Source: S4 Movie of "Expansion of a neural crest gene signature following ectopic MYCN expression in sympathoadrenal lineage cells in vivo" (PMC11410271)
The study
The authors express human EGFP-MYCN, or EGFP alone as control, from the dbh promoter in sympathoadrenal lineage cells of zebrafish, and study how these neural crest-derived cells differentiate in early larvae.

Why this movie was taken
It is the green channel alone from a control time-lapse of a living, anaesthetised dbh:EGFP larva crossed to sox10:mRFP (a membrane red reporter of sox10 expression, not shown here). Green is EGFP in dbh-expressing cells; there is no MYCN transgene. The view is a single panel, cropped around the developing superior cervical ganglion, which was kept centred in the crop at each time point. Confocal, 20x objective, 28°C, from about 70 to 118 hours post fertilization. The printed clock runs from 0 to 47 h 13 min over 74 frames, about 39 min apart if evenly spaced. No scale bar; the crop may be about 60 µm wide, as in the fixed samples, but this is not confirmed. Orientation is not marked.

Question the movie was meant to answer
Where are the EGFP-positive cells of the control ganglion, and what, if anything, changes in their arrangement, shape or brightness over this period?

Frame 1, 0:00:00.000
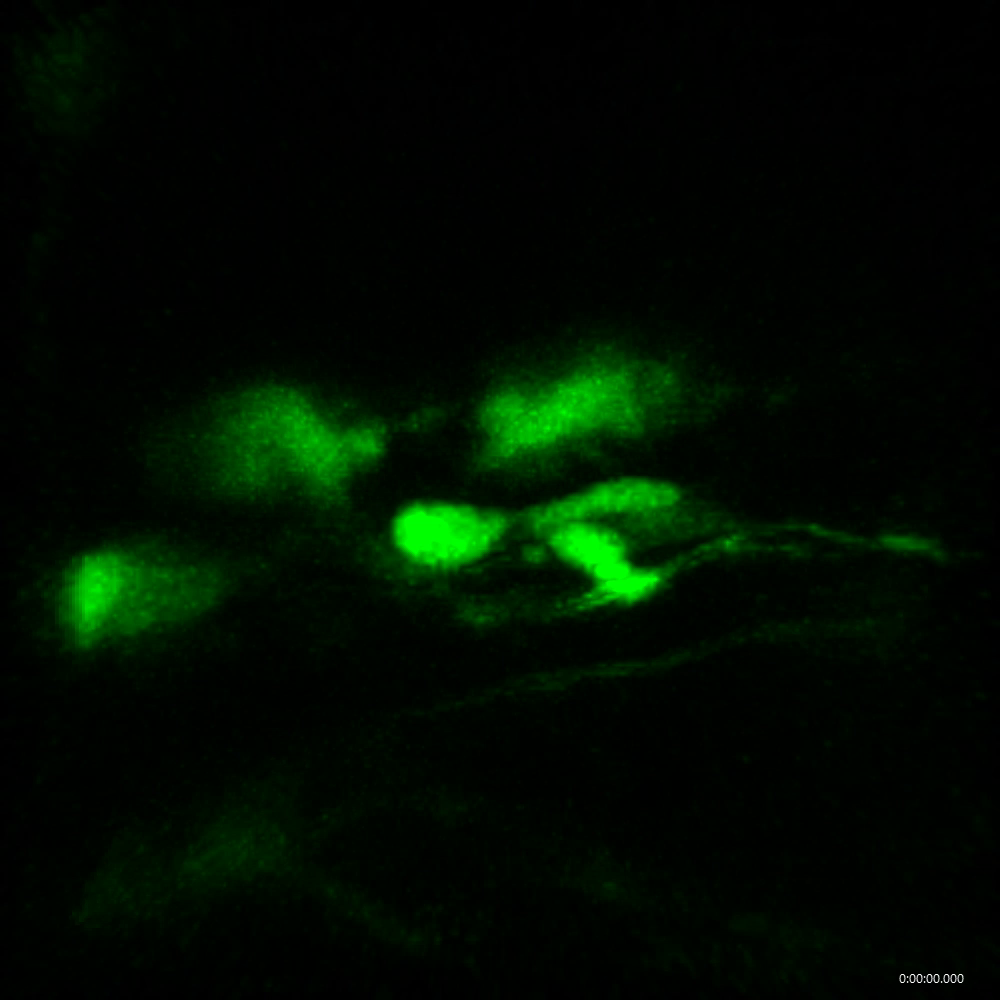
The developing superior cervical ganglion is a small sympathetic ganglion built by neural crest cells that migrate in, coalesce and become noradrenergic neurons. Dbh converts dopamine to noradrenaline, so EGFP driven by the dbh promoter reports cells that have entered this sympathoadrenal programme. In zebrafish this ganglion appears at about 36 hours as several small aggregates below the notochord and enlarges until about 4 days [PMC3675015]. Known work shows that sox10 marks earlier crest and glia and falls as neurons differentiate, and that young sympathetic neurons in culture can still divide while extending axons [PMC1805739]. With no MYCN transgene, this larva shows the normal baseline.

At the start, the ganglion is a loose, sparse group rather than a packed ball, spread over roughly 60 to 70 µm of body axis. Three strongly EGFP-positive cells or cell parts lie close together at its centre: one rounded and tapering, one elongated, and one angular and drawn out into fibres. Dimmer, broader cells lie beside them; their softer outlines suggest greater depth, so weaker signal need not mean lower dbh promoter activity. Another cell lies apart at the head end, with a straight edge where the isolated volume cuts it off; a second body joins it just beyond that border. EGFP also fills thin, roughly parallel processes running tailward from the core, probably neurites, so some cells already look neuron-like. Whether every fibre arises from these cells cannot be traced here.

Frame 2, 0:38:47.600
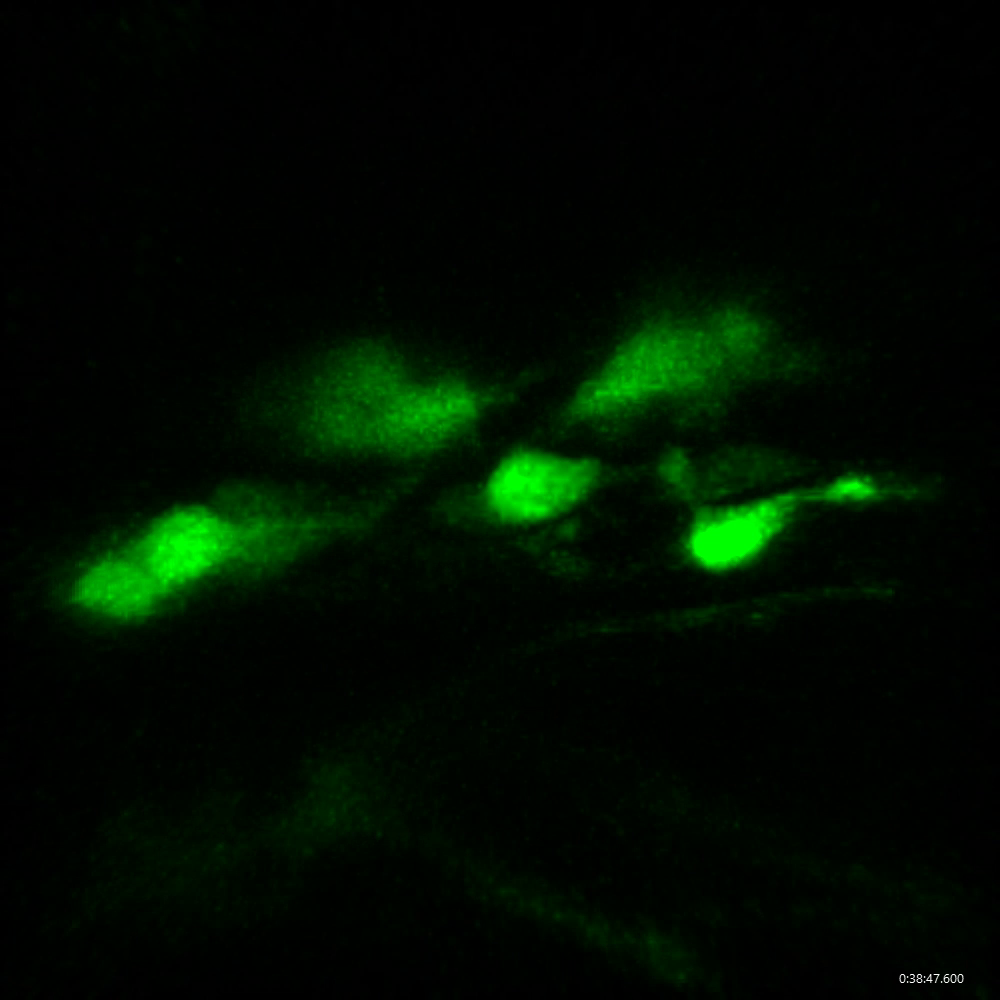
The ganglion keeps its loose layout over these 39 minutes, while one central cell changes shape. Most of the group has shifted together by about 11 µm, as have the spinal nerves in the wider view of this larva, so that displacement is movement of the whole larva rather than migration.

Relative to its neighbours, the angular EGFP-positive cell now appears as a compact teardrop, its body tapering into a process with a bright swelling along it. It may have pulled in its short arm and fine fibres while keeping one main neurite, as young neurons often do when remodelling. The elongated cell beside it fades at the same time to a dim patch in nearly the same place. That is too abrupt for loss of stable EGFP through promoter shutdown. The wider view, which shows superficial nerve and deep spinal cord together, loses its brightness too, so a simple change of focal plane is unlikely. It may have sunk deeper, or its bright part may have been an arm that the teardrop cell drew in.

At the outlying end, a second EGFP-positive body now adjoins the cell there. It was already present but cut off by the edge of the view, so it marks neither division nor arrival.

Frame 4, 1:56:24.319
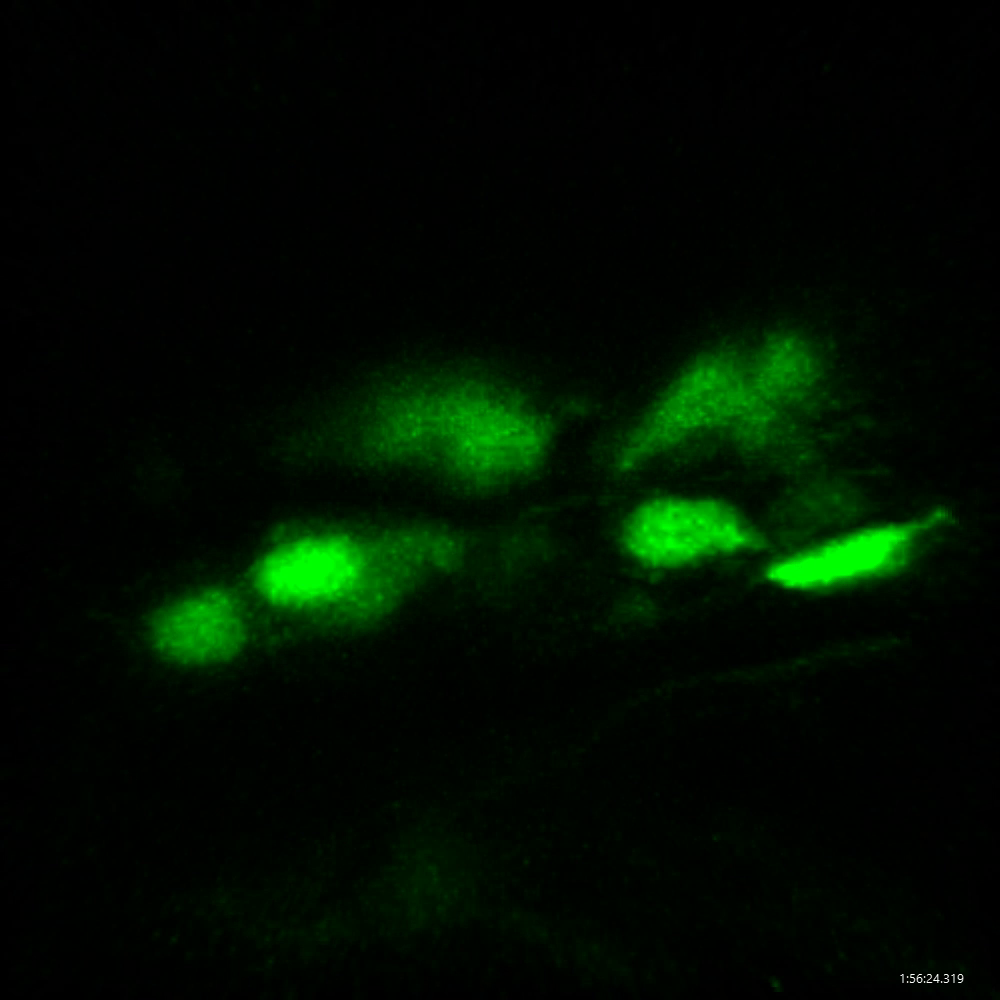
The central cells of the ganglion are rearranging slowly while their EGFP stays strong, so the dbh programme appears to be held as positions and shapes change. Allowing for the group's shared shift, the rounded cell first tapers toward the teardrop-shaped cell, then its body follows until their ends nearly meet. It moves steadily relative to the dim neighbours, which suggests short-range movement toward a contact, as in coalescing ganglia, although tissue deformation could also do this.

The teardrop cell lengthens into a smooth spindle as the swelling on its process is replaced by cell body. Its soma may be advancing into that process, as migrating neurons often do, or a different optical plane may now cut it lengthwise.

The outlying pair stays joined at first, then separates by a narrow dark gap. They could be sister cells parting, but no division was seen, and they may simply be neighbours.

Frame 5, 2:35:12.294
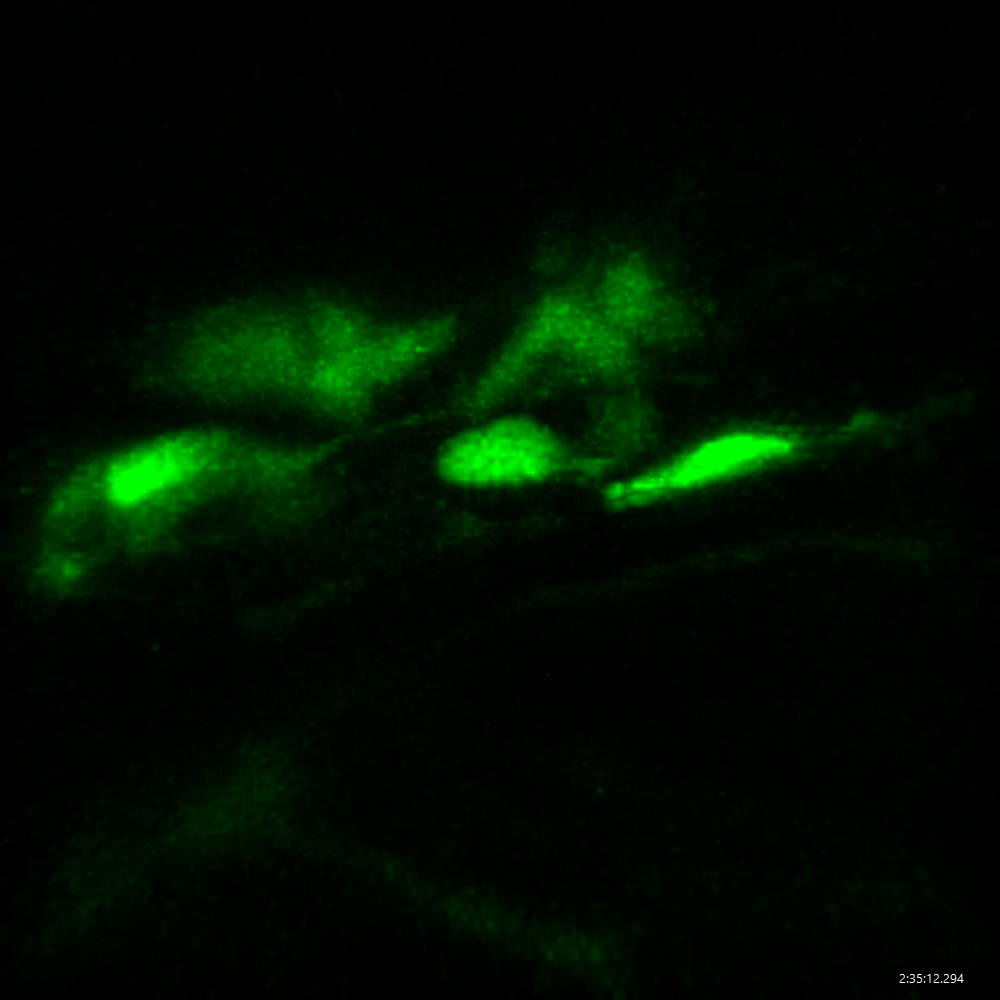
The ganglion's cells keep their EGFP and look more neuron-like, with processes joining bodies that earlier seemed separate. The whole group has shifted together, so only relative changes count. The gap between the rounded cell and the spindle cell widens again, but not because the rounded cell retreats: measured against the spinal nerves in the wider view, both bodies advance tailward, the spindle cell by about 6 to 9 µm and the rounded cell, now a smooth oval, by about 4 µm. A short, thin process spans the gap they leave, so the oval may be keeping contact through a neurite while its neighbour moves ahead, although no junction is resolved.

The spindle cell now extends a longer, beaded process away from the group, while its near end looks split into fine strands. The outlying cell tapers into a fibre toward the core, and one dim neighbour shows a pointed arm. Faint traces of both were already present, so a change of viewing depth or angle may have revealed them as much as new growth did.

The outlying pair's second body is reduced here to a small spot beside a dim arc, because the edge of the view cuts through it. The wider view still shows it at full size, so this is no loss of a cell.

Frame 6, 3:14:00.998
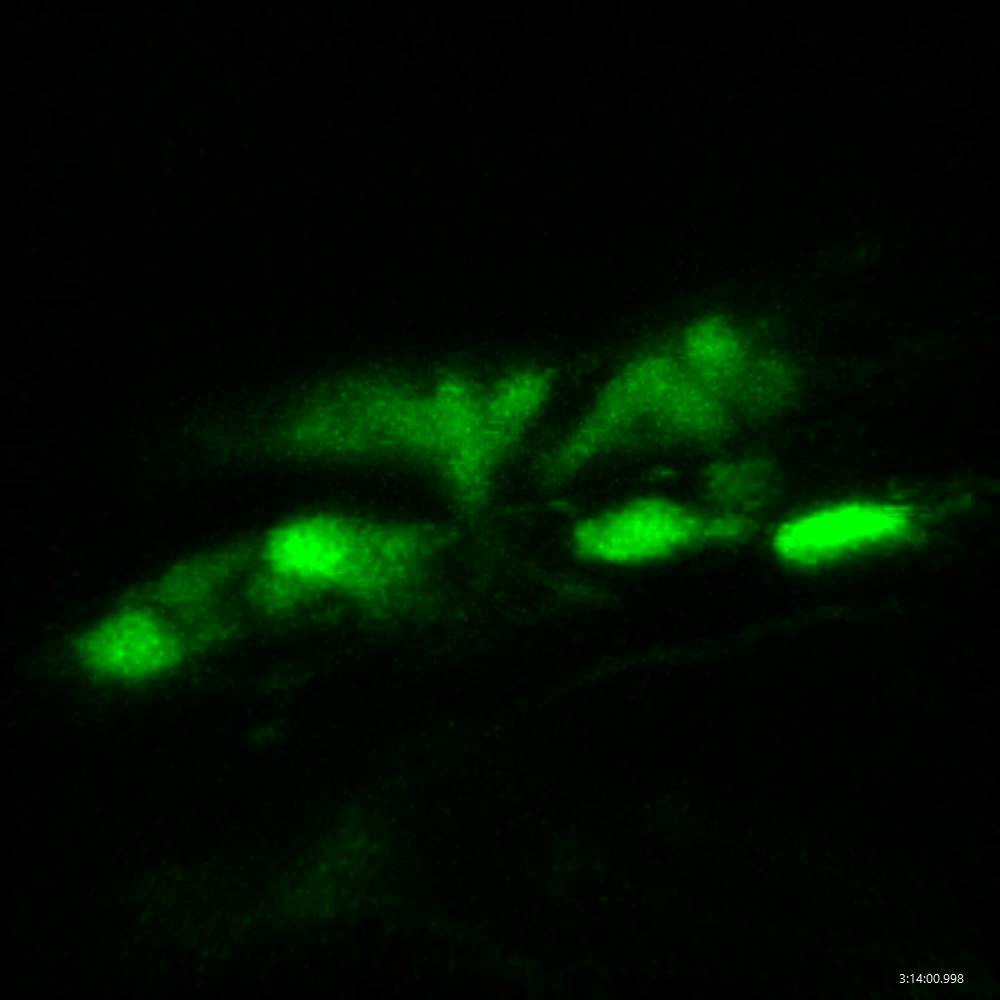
The ganglion keeps its EGFP-positive cells and loose layout while one outlying cell starts toward the core. The outlying pair changes most: the second body is again a whole rounded cell, because the edge of the view no longer cuts it, and its partner sits about 20 µm from it, up from about 14 µm at 1:56. Against the spinal nerves in the wider view, the end cell stays put and its partner moves roughly 5 to 7 µm toward the core in this step. That is one cell advancing rather than a pair drifting or tilting apart, and no mitotic figure identifies them as sisters.

The oval and spindle cells shift nearly together, while at least one of the dim neighbours lags by about 2 µm. So small an offset suits a slight change of tilt or viewing angle better than independent migration.

The spindle cell is now a shorter, blunter rod, and the outlying cell's fibre toward the core has nearly vanished. Neurite retraction is possible, but several fine processes fade together, so a change of depth or angle is likelier. The oval cell still extends its short process toward the spindle cell, and a dim neighbour now looks forked, suggesting that neuron-like branching persists.

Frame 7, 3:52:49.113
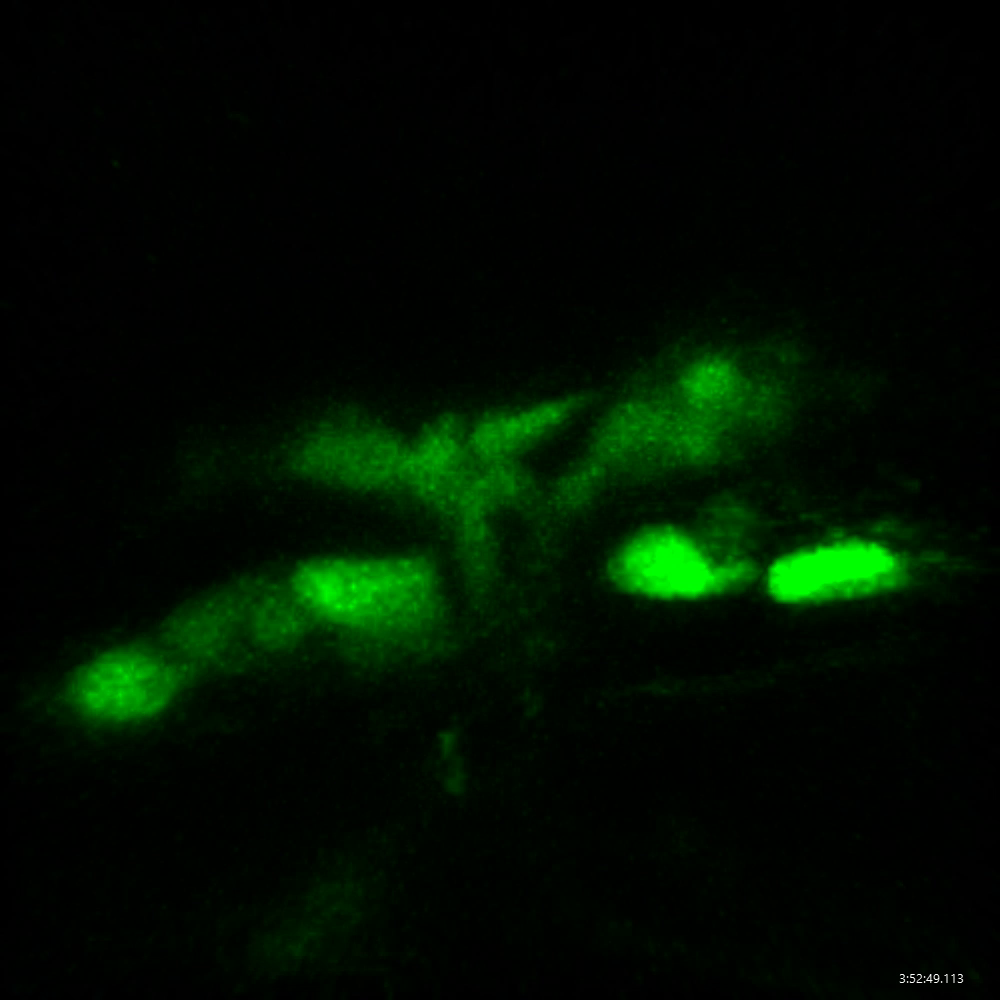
The ganglion's oval EGFP-positive cell moves toward the spindle cell again, this time with its body appearing to advance along its own process. After allowing for the group's shared shift, the rear and front of the soma both move forward while the process tip stays almost in place, so the process shortens and the body rounds up. Soma movement behind an anchored process would explain this. Against the spinal nerves the oval has moved tailward in each step since 1:56, by about 9 µm in all, so this is a continuing slow advance rather than a body shifting back and forth. A narrow dark gap still separates it from the spindle cell.

At the outlying end, the pair moves farther apart because the core-side cell again advances about 4 µm while the end cell stays behind, and two dim rounded bodies are clearer between them. This end therefore looks more like a short chain of cells than a pair of sisters.

The dim forked neighbour now has a slender, pointed arm and a longer downward stalk. These could be growing neurites, or overlapping cells seen from a new angle.

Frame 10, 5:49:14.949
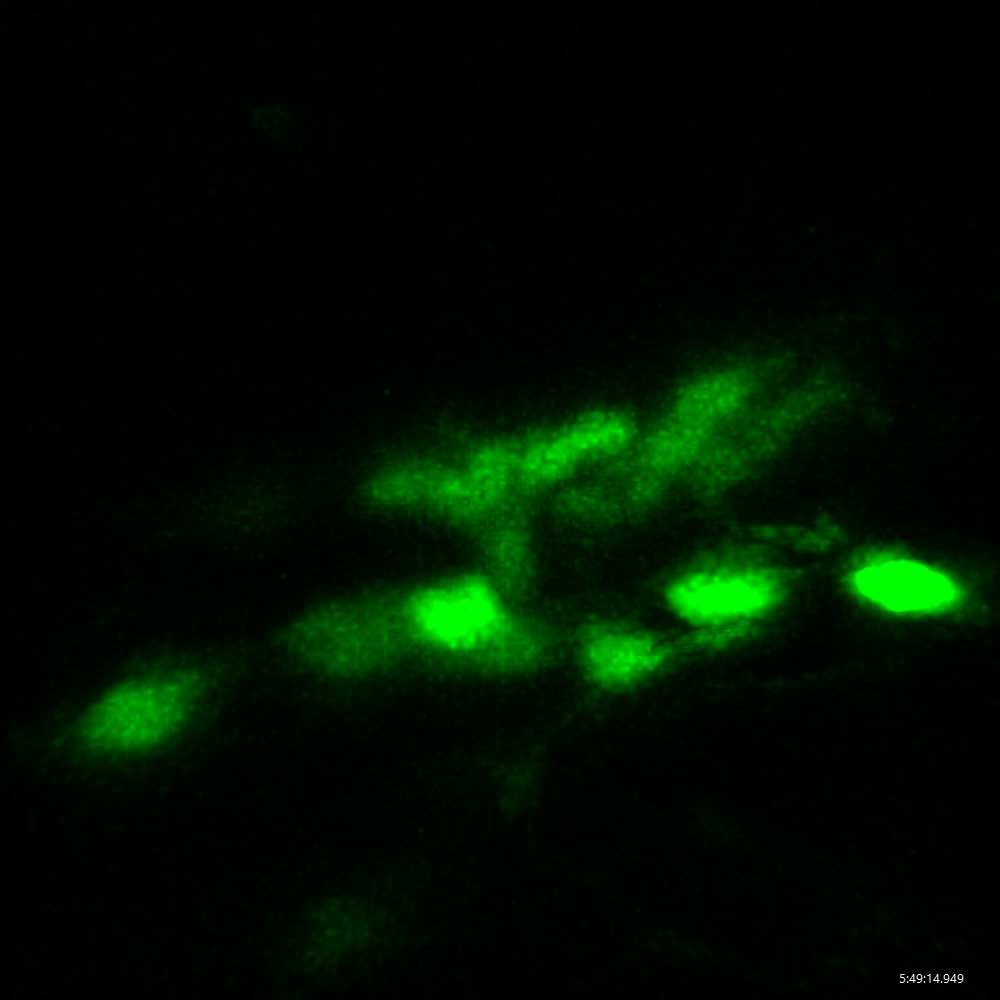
The ganglion reveals another neuron-like EGFP-positive cell beside the oval cell. A faint streak comes first, then two linked patches, and finally a compact body with a fibre running beneath the oval cell and a finer process on its opposite side. This process-first sequence fits a soma moving along its neurite, or a cell emerging from behind others. New dbh promoter activity would probably brighten a whole cell more evenly and slowly. The body arises apart from the oval cell, with no mitotic figure, so division is unsupported.

The oval cell loses its short process as its gap with the shortened spindle cell widens, so their approach did not end in lasting contact.

In the outlying chain, the bright core-side cell advances about 10 µm toward the core in these two hours, measured against the spinal nerves, while the end cell stays behind. The nerves keep their own spacing, so this is active movement more than tissue stretch.

The dim fork now resolves into several elongated, overlapping bodies, weakening my earlier reading of it as neurite branching.

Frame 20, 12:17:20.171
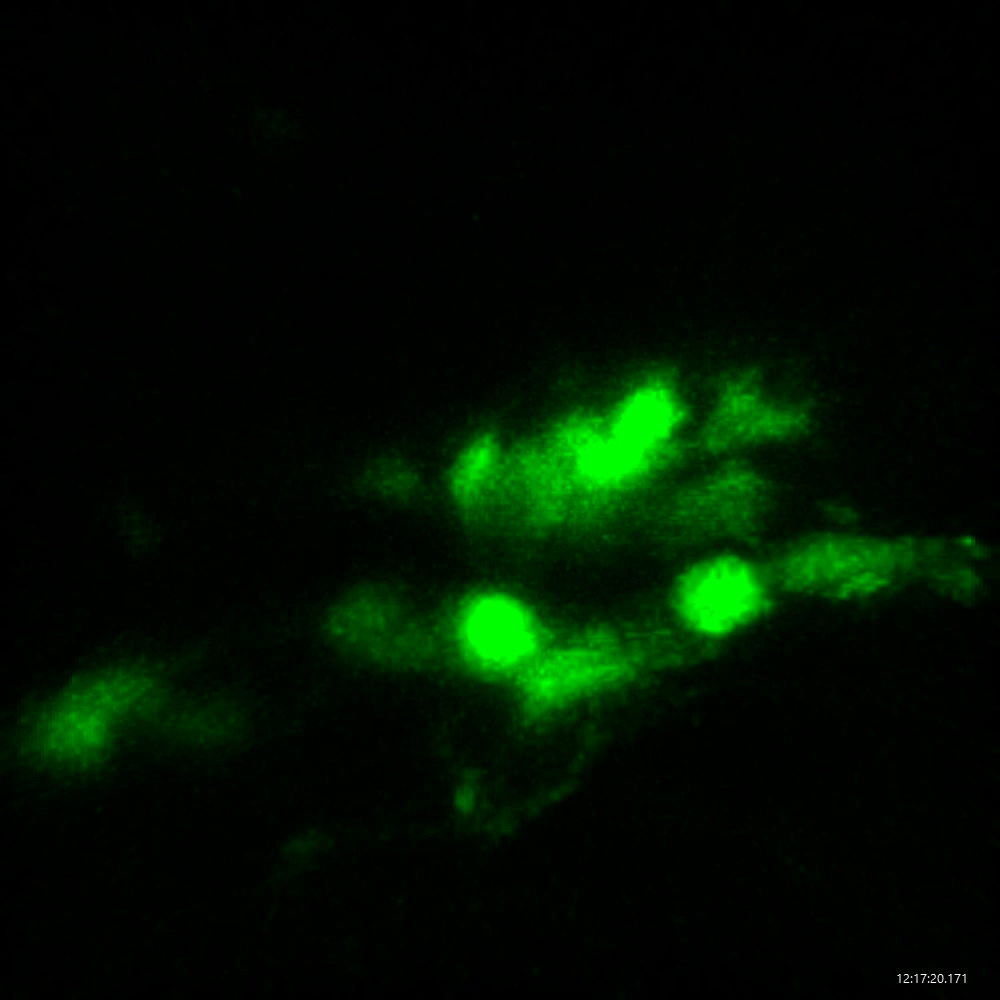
The ganglion condenses in this interval, with EGFP expression maintained. Its cells had been strung along the body axis; their axial spread falls by more than a third, while the two spinal nerves that flank them keep a constant spacing of about 62 µm. This is genuine coalescence rather than tissue compression. The outlying chain's core-side cell slows, gaining only about 5 µm, and rounds up until its edge meets the neuron-like cell; the chain's end cell drifts about 5 µm the other way.

The dim neighbours gather into a broad rounded body, which then gives way to a compact, bright two-lobed shape. Overlapping cells explain this best; division is possible, but no chromosomes or separated daughters are visible.

The spindle cell shrinks and nears the oval cell, then by 9:03 only one strong body remains, also in the wider view, so it may have slid over or behind the oval. A dimmer, fibrous body later lies beside the oval on the tail side. In the wider view a slender cell farther tailward meanwhile sends a process toward the oval and shifts nearer, so the body could be that cell arriving or the spindle cell emerging again.

Below the chain's leading cell, a beaded process appears and briefly carries a bright tip swelling. It could be an exploring neurite, although it ends as part of a loop toward the neuron-like cell, leaving its origin unclear.

